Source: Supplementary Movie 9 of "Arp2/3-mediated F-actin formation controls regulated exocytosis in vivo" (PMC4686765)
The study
The authors image regulated secretion at the level of single granules in salivary glands dissected from third-instar Drosophila larvae and kept alive in culture, and ask what the actin cytoskeleton does in it. In untreated glands, large secretory granules (3-8 µm across) filled with mucin-type glue proteins release their cargo across the apical plasma membrane into the gland lumen.

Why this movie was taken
It is a drug experiment. Secreting glands expressing Sgs3-GFP, a fluorescent secretory cargo protein (shown in white), were treated with 3 µM latrunculin A, a drug used to block actin polymerization, added to the medium immediately before imaging. Confocal microscopy, one grey-scale panel; this is a magnified view, and the full imaging field is a separate movie. Actin and membranes are not labelled here. No label in the frames marks the lumen or the apical membrane. The printed clock runs from 00:00:00 to about 00:23:10, read as h:min:s. Scale bar 5 µm.

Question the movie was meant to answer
What happens to individual cargo-filled granules, in size, shape, brightness and relation to their neighbours, when actin polymerization is blocked?

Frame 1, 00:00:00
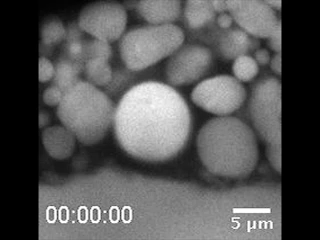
These larval salivary gland cells are packed with granules of Sgs3-GFP, a mucin-type glue protein, and the broad, evenly fluorescent region bordering them is probably the lumen, already holding secreted glue. The dark strip between would then be apical cytoplasm, ending at an unlabelled apical membrane. In normal secretion a granule fuses with that membrane, opens a pore and empties into the lumen. Such giant granules hold viscous cargo and a lot of membrane, so fusion alone may not empty them: in untreated larval glands, actin and then myosin assemble on the fused granule and squeeze it (PMC10501449). Latrunculin A sequesters actin monomers, so this experiment asks what fails without new filaments.

The drug has only just been added, so this is close to a starting state, though not an untreated control. Most granules are separate and sharply bounded, some round, others oval or wedge-shaped where they crowd together. The brightest, near the lumen, is round and about 10.5 µm across, above the usual 3-8 µm. In untreated glands from this study, single granules beside the apical membrane suddenly brighten two- to threefold, round up, and then shrink away within one to two minutes. This granule may therefore already have opened to the lumen. Maturing glue granules acidify, which quenches GFP (PMC9813115), so the dimmer neighbours may simply be sealed and acidic; lower cargo or focal depth could also explain them. One frame cannot show which granules, if any, have already fused.

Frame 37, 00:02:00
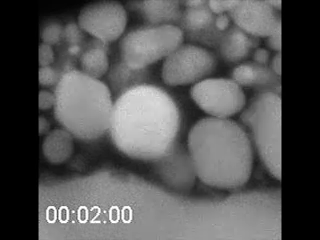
Several granules abruptly brighten and enlarge within minutes of latrunculin being added, as expected when a pore opens onto another compartment. Between 00:50 and 01:00 the large dim granule beside the brightest one gains over half its area, extending into the spot held by a smaller neighbour, then slowly rounds up. That suggests two membranes joined. The product is brighter than either parent had been, so mixing alone cannot explain it; fusion may also have raised an acidic granule's pH and unquenched its GFP, or hidden cargo joined from another depth.

At 01:40 the oval granule lying against the apical strip brightens by about an eighth in one step. By 02:00 it is rounder and about a quarter larger in section than before, and the luminal boundary beside it is indented. Swelling and rounding with about this gain in area mark apical fusion in untreated glands (PMC10501449), so this granule has probably opened to the lumen, although a hidden granule partner would look similar. Its neighbour at the frame edge brightens at the same moment. A small granule lodged between them stays faintly visible, so it is not a clear donor.

The brightest granule narrows from about 10.5 to 10 µm and dims slightly, without collapsing. A faint body emerges between it and the lumen; it may be a granule swelling or moving into focus. Without a control here, the drug cannot yet be blamed for any of these fusions.

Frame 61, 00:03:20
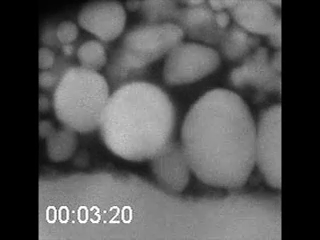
Two neighbouring granules fuse here, giving the clearest evidence yet for granule-granule fusion. A smaller, brighter granule rests against a larger, dimmer one until 02:40. By 02:50 they share one peanut-shaped outline with a broad neck, so the opening widened within about 10 seconds. The Sgs3-GFP is still brighter at the smaller granule's end, then becomes nearly even as the body turns pear-shaped and, by 03:20, egg-shaped, about 10 by 13 µm. Membrane tension probably drives this rounding, with cargo flowing and mixing inside. The product does not visibly empty into the lumen.

Contact alone is not enough: the brightest granule and its other large neighbour touch throughout but keep different brightnesses. The brightest granule dims further while widening slightly, so its earlier narrowing did not continue. Dilution by swelling, perhaps through an open pore, now fits better than simple emptying, though a focal shift remains possible. The faint body beside the lumen sharpens, but its connection to the lumen is unresolved.

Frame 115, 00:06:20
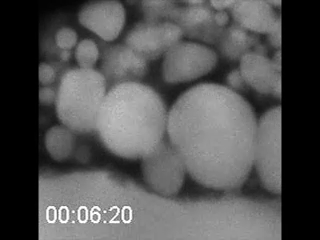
The largest compound granule takes on more cargo, probably through another fusion, and still does not empty. It first shortens and rounds, then gains about a sixth in area between 03:50 and 04:20, when its upper end bulges outward and carries brighter Sgs3-GFP. The bulge then smooths, and growth nearly stops at about 12 by 14 µm. A jump followed by a plateau fits membrane merger better than steady swelling, though no donor is visible; it may lie out of plane or in the irregular cluster beyond that end.

A faint bridge of signal crosses the dark apical strip beneath this granule. If it is an open pore, the granule has reached the lumen but cannot expel its contents, as expected if actin supplies the squeeze; out-of-focus light could look similar.

The brightest granule dims further and shrinks slightly, weakening the swelling idea. Beside it, a small granule narrows and forms a neck onto its larger neighbour, perhaps beginning to fuse. The faint luminal body widens but stays distinct.

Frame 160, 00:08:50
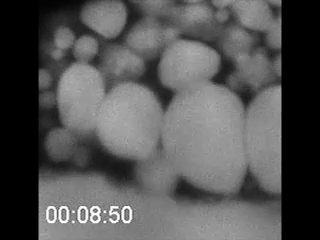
The compound granule is fusing with yet another neighbour, and this time the donor is visible. The dim, wedge-shaped granule behind it, away from the lumen, stays separate and dark-bordered through 08:40. At 08:50, within 10 seconds, it has swollen and rounded, its Sgs3-GFP signal has risen by about a third to match or slightly exceed the compound granule's, and the dark gap has given way to a broad, only slightly dimmer junction. The compound granule does not dim or shrink, so cargo flowing backward from it is a poor explanation. A pore that let an acidic granule equalise with a more neutral partner, unquenching its GFP, fits better, though a focal shift may add to the brightening. If so, the compound granule is probably already open to the lumen.

The neighbour cut off at the frame edge brightens abruptly at 07:30 and by 07:50 extends well away from the lumen, a step that fits another merger. It presses along the compound granule, while their boundary persists.

The faint luminal body also changes: at 08:40 it brightens slightly, and at 08:50 the dark strip between it and the lumen largely disappears. It is probably a granule opening to the lumen, although tilting could blur that boundary.

The necked small granule remains distinct, so its suspected fusion is unconfirmed.

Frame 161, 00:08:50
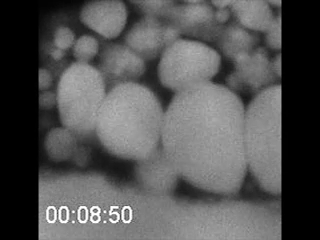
The gland has not visibly changed: the clock still reads 00:08:50, and the granules keep the same outlines, contacts and Sgs3-GFP levels. This is effectively the same moment again, so it cannot show whether the new neck is stable, widening or passing cargo.

The compound granule and its newest partner are joined by signal across the neck, whereas a thin dark line still separates the compound granule from the neighbour at the frame edge. That contrast supports an open connection in the first pair and only contact in the second. The neck is slightly dimmer than either lobe, however, so a tilted, still-intact boundary remains possible. Rounding into one body would settle it.

The compound granule's luminal flank also blends into the faint body that appears open to the lumen. It may therefore reach the lumen through that body, though overlap in depth could look the same.

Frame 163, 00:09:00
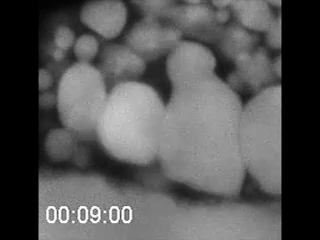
The fusion in doubt at 08:50 is now convincing: the compound granule and its partner behind it share one smooth, bottle-shaped outline. Within 10 seconds the dim line across the neck disappears, the partner's lobe narrows from about 8 to 6.5 µm, and Sgs3-GFP becomes almost even through both. Membrane tension is probably drawing the smaller lobe into the larger one as their cargoes mix.

The brightest granule, long in contact with the compound granule, now appears to fuse with it too. Their dividing line is lost along much of the contact, replaced by a gradient from bright cargo to dim, as expected before mixing is complete. Its whole lobe brightens by about a sixth, although it is opening onto a dimmer partner, so dilution or inflow from that partner cannot explain it. A rise in pH could, if this granule had resealed and become acidic again as it dimmed over the previous minutes; a focal shift or hidden merger could too.

The faint luminal body shrinks and fades as the dark strip reopens. Brightening, losing its boundary with the lumen and then shrinking within about 20 seconds is what a small granule emptying into the lumen would look like. But the compound granule's flank also broadens toward its place, so it may instead have merged with that granule or left focus.

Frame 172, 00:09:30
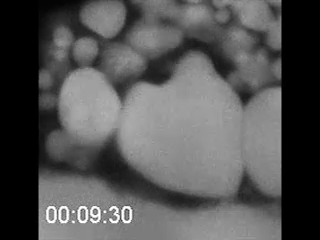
The brightest granule's fusion with the compound granule, only suspected at 09:00, is now convincing. By 09:10 they share one continuous outline, with only a notch marking the old junction. Sgs3-GFP is still brighter in the newcomer's lobe, then nearly evens out by 09:30 as cargo mixes. The far edge draws inward, the notch shallows and the earlier partner's lobe sinks to a blunt peak, probably as membrane tension rounds the body faster than viscous cargo can resist. The product, roughly 18 by 21 µm, shows no obvious loss of area, so this looks like pooling rather than secretion.

The oval granule beside it abruptly widens into the vacated space and brightens by about a tenth between 09:10 and 09:20, reaching about 9 µm across by 09:30 from about 7. Relieved crowding could explain the widening but not the sudden brightening. The paired steps resemble the earlier fusions, so this granule has probably opened to a hidden partner or to the lumen, though a focal shift remains possible.

The dark apical strip now runs beneath most of the compound granule, with no clear sign of cargo reaching the lumen; the faint luminal body is gone, its fate unresolved.

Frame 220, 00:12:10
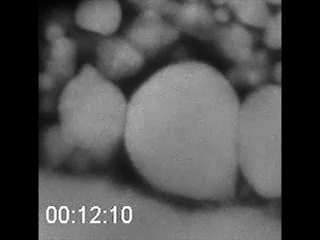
The oval granule beside the compound granule fuses with the small round granule behind it, away from the lumen. The two stay distinct through 11:40, with a dim gap between them. At 11:50 the small one, roughly 4 µm across, has become a finger of Sgs3-GFP continuous with the oval granule, with no gap left. The finger tapers by 12:00 and is a blunt nipple by 12:10. The pore therefore opened and widened within 10 seconds, after which membrane tension probably drew the small granule's membrane and cargo into the larger one over about 20 seconds. So small a granule is pulled in quickly.

The compound granule spends these minutes relaxing: its notch and peak disappear by about 11:10, leaving a dome, now about 16 by 19 µm. Membrane tension probably drives this. Its luminal corner stays pointed, perhaps held by its neighbour or by an attachment to the apical membrane, but it still does not visibly empty.

The oval granule gradually dims to nearly the compound granule's level while widening slightly, before the small granule fuses. Dilution or a focal shift fits; a thin boundary between the two large granules argues against full merger.

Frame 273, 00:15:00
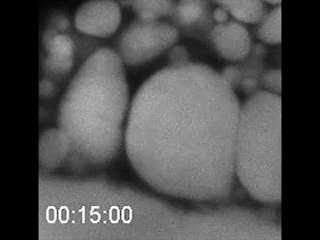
The oval granule fuses with another neighbour, so pooling now continues in a second compound granule. The nipple left by its last partner flattens into a dome by about 13:10, completing that merger. At 13:40 a dimmer granule behind it, away from the lumen, is still separated by a dark line. At 13:50 the two are one body with a neck, and the donor's lobe has swollen and brightened by about half, to slightly above the recipient's level, before dimming again by 14:00. The recipient does not dim as this happens, so inflow from it is a poor explanation; unquenching as the donor's pH rises fits better, though cargo from outside the focal plane may contribute. The waist fills in by 14:30, leaving a tapered body about 8.5 by 15 µm at 15:00. Opening within 10 seconds, then rounding over a minute or more, fits membrane tension working against viscous cargo.

The large compound granule stays near 16 by 19 µm while its pointed luminal corner rounds off, which weakens the idea of a firm apical attachment there. A narrow gap now separates it from the oval granule: their long contact did not lead to fusion. Neither visibly empties.

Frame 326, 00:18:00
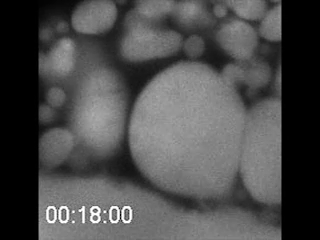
Pooling slows, and the large compound granule is near mechanical rest. It holds at about 16 by 18.5 µm with even Sgs3-GFP, and neither it nor the lumen shows a sign of discharge. A thin boundary still separates it from its neighbour at the frame edge. A small round granule resting on its rear surface moves off intact by 16:30, so even with actin assembly blocked, touching does not ensure fusion; a fusion-competent membrane contact is probably needed.

The second compound granule shrinks gradually from about 8.5 by 15 to 7 by 12 µm, but its edges blur while its centre stays bright. Small granules beside it sharpen meanwhile, and the large one keeps its crisp outline, so this is probably local movement or rounding out of the focal plane. Slow emptying is less likely, though not excluded.

Farther from the lumen, an elongated granule extends toward the one behind it from about 17:00, and by 18:00 signal bridges one side. This may be a new fusion, or a third granule entering focus.

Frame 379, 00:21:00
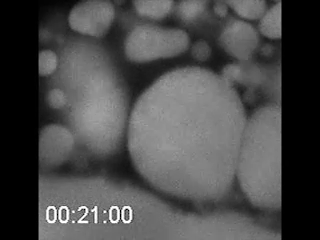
The second compound granule may be taking in another neighbour, so pooling could be continuing slowly. A bright, irregular granule beside its rear end keeps its outline through 19:10, looks larger and brighter at 19:20, and blurs at 19:30. By 20:00 it is replaced by dimmer, diffuse Sgs3-GFP continuous with the compound granule, which then fills out to a body about 7.5 by 15 µm. Sudden brightening just before a granule loses its outline is what the earlier mergers showed. The rear lobe slowly brightens by 21:00, but a gradient from the brighter front lobe remains, so mixing is incomplete or the rear is still rising into focus. Both lobes are blurred and no neck is resolved, so movement in depth could explain much of this. The regained length weakens slow emptying as the reason for the earlier shrinkage.

The elongated granule farther from the lumen did not fuse with the one behind it: a clear dark gap opens between them by 19:30, so the signal bridge at 18:00 was probably a third granule passing through focus.

The large compound granule stays near 16 by 18 µm, still separate from its frame-edge neighbour, with no visible discharge.

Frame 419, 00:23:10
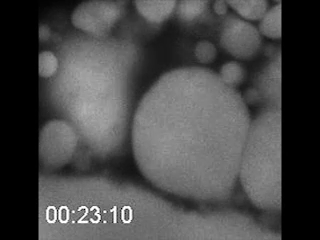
The second compound granule takes in the elongated granule farther from the lumen, so granule-granule fusion is still under way more than 20 minutes into latrunculin. The donor, about 9 µm long, stays separate through 22:10. At 22:20 it brightens by about a third in one step, while still close to full length and touching a hazy bridge to the compound granule. By 22:30 it is shortening, by 22:50 only a nub remains, and by 23:10 just a shoulder, while the recipient's rear widens from about 8 to 12 µm. A pore probably opened first, and membrane tension then drew the donor in within about 50 seconds. The brightened donor outshines the rear lobe it is joining, so unquenching by a rise in pH fits better than inflow, though a depth change is possible.

A faint dim band between the recipient's two lobes persists at 22:20 and is gone by 22:30, so the merger suspected near 20:00 may have completed only now.

The large compound granule stays near 16 by 18 µm without visible discharge. In untreated glands from the same study, granules beside the lumen brighten, round up and shrink away within one to two minutes. Here, across the movie, granules pool cargo more readily than they expel it, consistent with actin normally promoting emptying and limiting granule-granule fusion.

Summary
Larval salivary gland cells store Sgs3-GFP glue in large granules that normally fuse with the apical membrane, recruit actin and myosin, and empty into the lumen. In untreated glands from this study, such granules suddenly brighten, round up and shrink away within one to two minutes. Here, with latrunculin, granules mainly pool. A likely merger occurs by 01:00, and at 01:40 a granule beside the lumen brightens and swells by about a quarter in area, probably as it fuses apically. It joins a neighbour through a broad neck between 02:40 and 02:50. This compound granule takes in a partner behind it (08:50-09:00), then the brightest granule (09:00-09:30). It settles by 15:00 at about 16 by 19 µm and changes little afterward. A second compound granule takes in partners at 11:50, 13:50 and 22:20-23:10, less certainly near 20:00, when it is blurred. Membrane tension working against viscous cargo probably sets the sequence of fast opening and slower rounding. No large granule visibly discharges; one small faint body at the lumen may have emptied at 08:50-09:10.

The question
Individual granules lose their separate identity: they join neighbours, grow well beyond 3-8 µm, pass through peanut, bottle or pear shapes, then round up while Sgs3-GFP evens out. Many brighten in one 10-second step as they open, sometimes above the level of their partner, and then dim. Large granules persist without collapse. The movie answers the descriptive question well: fusion is clear at 02:50, 09:00-09:30, 11:50 and 13:50, and persistence at 15:00-23:10. Which granules had reached the apical membrane is only inferred, from swelling and brightening. Compound fusion is rarely seen in untreated glands (PMC10501449), and cytochalasin D gives similar pooling in this study, so actin loss is the likely cause; this movie alone, without an actin marker or full depth, cannot prove it.

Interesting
Contact does not guarantee fusion. The compound granule and its frame-edge neighbour stay pressed together from 09:00 to 23:10, while other partners fuse. Fusion may require particular SNAREs, perhaps acquired from the apical membrane. The persistent boundary is clear; the cause is a guess. Imaging tagged syntaxins and an apical membrane marker during latrunculin treatment would test it.

Granules brighten when they fuse. Between 08:40 and 09:20 the total signal of the merging granules rises by about a tenth with little change in area, so simple transfer of cargo is not enough. Glue granules acidify as they mature, which quenches GFP (PMC9813115), so a pore to a neutral compartment could unquench it; focus or cargo from another depth could contribute. The brightest granule then dims toward luminal level by 08:30. Bleaching is unlikely, because the lumen holds its signal over that time; dilution through an open pore, or resealing and re-acidification, could explain it. A pH-insensitive tag on Sgs3 and a fluorescent dextran in the lumen would separate these.

Necks open within 10 seconds, but rounding takes from about 20 seconds for a small granule to two minutes for a large one. Cargo viscosity and membrane tension probably set this pace; I am confident of the timing, less of the mechanism. Faster imaging across granule sizes, with FRAP of Sgs3-GFP, could separate them.

